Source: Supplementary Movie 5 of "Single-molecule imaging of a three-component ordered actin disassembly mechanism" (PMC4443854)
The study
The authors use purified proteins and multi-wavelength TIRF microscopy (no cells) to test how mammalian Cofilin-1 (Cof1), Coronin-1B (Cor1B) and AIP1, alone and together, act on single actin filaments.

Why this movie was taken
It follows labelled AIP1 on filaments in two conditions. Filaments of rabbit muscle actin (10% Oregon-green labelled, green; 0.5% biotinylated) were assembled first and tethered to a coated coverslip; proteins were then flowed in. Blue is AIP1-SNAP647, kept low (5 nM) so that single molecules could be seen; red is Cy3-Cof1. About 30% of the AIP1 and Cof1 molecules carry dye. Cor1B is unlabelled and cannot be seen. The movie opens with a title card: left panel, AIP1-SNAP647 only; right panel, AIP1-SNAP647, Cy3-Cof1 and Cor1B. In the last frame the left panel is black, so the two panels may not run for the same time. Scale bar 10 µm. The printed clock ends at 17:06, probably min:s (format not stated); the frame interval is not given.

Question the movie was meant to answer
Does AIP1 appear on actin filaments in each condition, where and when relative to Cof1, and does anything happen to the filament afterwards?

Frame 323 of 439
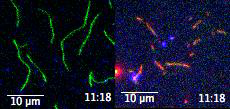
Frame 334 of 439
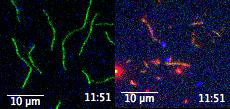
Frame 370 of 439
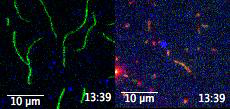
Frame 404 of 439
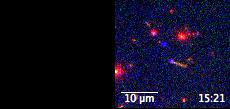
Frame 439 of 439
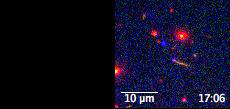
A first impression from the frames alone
AIP1 stays at one end of the longest-surviving filament, and that filament barely shortens. Seen: AIP1 signal arrives abruptly at this end by 14:36. It follows the end as the filament pivots and is still there at 17:06, while the filament stays near 4.5-5 µm and its neighbours have become 1-2 µm remnants. Known: AIP1 is mainly described as speeding disassembly of cofilin-coated actin, and capping of cofilin-bound ends has been proposed. Inference: end-bound AIP1 may be a stable product state that blocks growth or loss at the end, rather than a cutting state. The filament had already outlived its neighbours before AIP1 arrived, so protection is not shown, and an aggregate remains possible.

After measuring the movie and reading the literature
AIP1 parks on filament end without protecting it
On one cofilin-coated actin filament, a spot of the disassembly protein AIP1 lands on one end and rides it for at least 2.5 minutes with no visible cut, but the filament goes on shortening at the rate it had before, so there is no sign of protection.

What cannot be tested comes first: polarity is unmarked, saturated blue pixels prevent dye counting, nothing inside the filament marks which end loses subunits, and the flowed-in mix contains only the named proteins, so growth block cannot be seen. The one decisive test available, shortening before and after AIP1, went against protection.

AIP1 helps cofilin cut actin filaments, and the source paper says it then stays on the new end. The first reader saw AIP1 staying on one end of the last long cofilin-coated filament and proposed a stable state blocking growth or loss.

The binding is real, in this one filament. Between 14:33 and 14:36 (frames 388-389) blue at the left end rises from background to a level it keeps for at least 150 s; the other end stays dark. The spot follows the end as it slides and pivots, while a surface-stuck spot nearby hardly moves. No piece visibly breaks off: length and integrated signal show no step beyond the steady trend, though a piece below about 0.2 µm would be missed.

The filament is not special in how slowly it shortens: 0.30 µm/min before AIP1, 0.31 after. Nine neighbours nearly free of AIP1 have a median of 0.33, and 4 of 9 are slower than the target; the fragment with most AIP1 shortened fastest. Against my reading, one method shows a flat final stretch, but other thresholds do not. In Movie 8, the only other movie with labelled AIP1, one severed fragment shrinks by roughly a third while AIP1 stays on its end.

The paper already reports the main state: 56 of 63 AIP1 spots stayed on a new end, mostly barbed where polarity was known, with mean dwell of 29 or 137 s depending on assay, and only 2 of 48 severed ends grew with all three proteins. A review repeats this view.

What remains is narrow: AIP1 appears at an end that already existed and no cut is resolved. Only 1 of 12 tracked spots in this panel does this durably, with one brief candidate, and Movie 8 does not repeat it. It could be direct docking, a sub-resolution trim, or a small particle.

Verdict: end retention confirmed in one filament and known; protection from loss not supported; growth block untested here but in the paper. Raw blue data, marked polarity and many scored end landings would settle the rest.

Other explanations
1. AIP1 bound near the end and trimmed a piece below about 0.2 µm, so the end is a product of its own cut: about 35% (a variant inside the main explanation). Checks cannot exclude it.
2. Small AIP1 aggregate or multi-dye particle on the end: about 20%. For: saturated pixels, steady for 150 s, no bleaching step. Against: smaller and dimmer than the fixed spot (3290 vs 4830), similar in peak to other filament-associated spots (101 vs 110-129), and 90% of adsorbed spots bleached in one step in the paper. The saturation weakens both brightness comparisons.
3. AIP1 protects the filament from loss: about 7%. Against: same slope before and after; rate close to the median of 9 neighbours nearly without AIP1; the Movie 8 fragment shrinks with AIP1 in place; the fragment here with most AIP1 shortened fastest. For: late flat stretch by one method; an effect at one end only cannot be excluded.
4. Surface-stuck AIP1 touched by the end: under 3%; the spot moves with the end.
5. Bleed-through or display artefact: under 3%; no matching step in red or green.

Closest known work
PMC4443854 (source, opened; nearest): same end-bound AIP1, long dwell and growth block; there AIP1 lands on the side, the filament is cut, AIP1 stays. What is left as new: one landing on an existing end with no resolved cut, and an unchanged loss rate.
PMC10638096 (2023 review, opened at the AIP1 passages): the three proteins stay at or near new barbed ends and block growth; high AIP1 plus cofilin can suppress growth; AIP1 possibly speeds pointed-end loss. No docking on existing ends in the passages read.
PMC2654150 (opened at passages): AIP1 speckles taken as caps on cofilin-made barbed ends in cells, with fast dissociation.
PMC5505869 (opened in part): ADF speeds loss at both ends (pointed end up to 3.7 subunits/s), enough for about 0.3 µm/min (about 1.9 subunits/s at 370 subunits/µm, established knowledge) from one end; no AIP1 in those assays.

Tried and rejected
Dye counting: saturated, no bleaching step. Splitting loss between ends by kymograph: filament slides and pivots, no stable internal mark. Late plateau: threshold-dependent. Search for repeats of end docking: 12 candidate spots shown; two early ones (frames 200, 203) are cyan on green filaments and may be bleed-through; frames 270, 291 and 297 lie along filaments, and gaps or shrinkage follow in some; 253-258 is a brief end spot without an obvious cut; 262-267 ambiguous. Classification by eye at 0.27 µm per pixel, so the denominator is soft. Left-panel spots are brief, at most 19 detections.

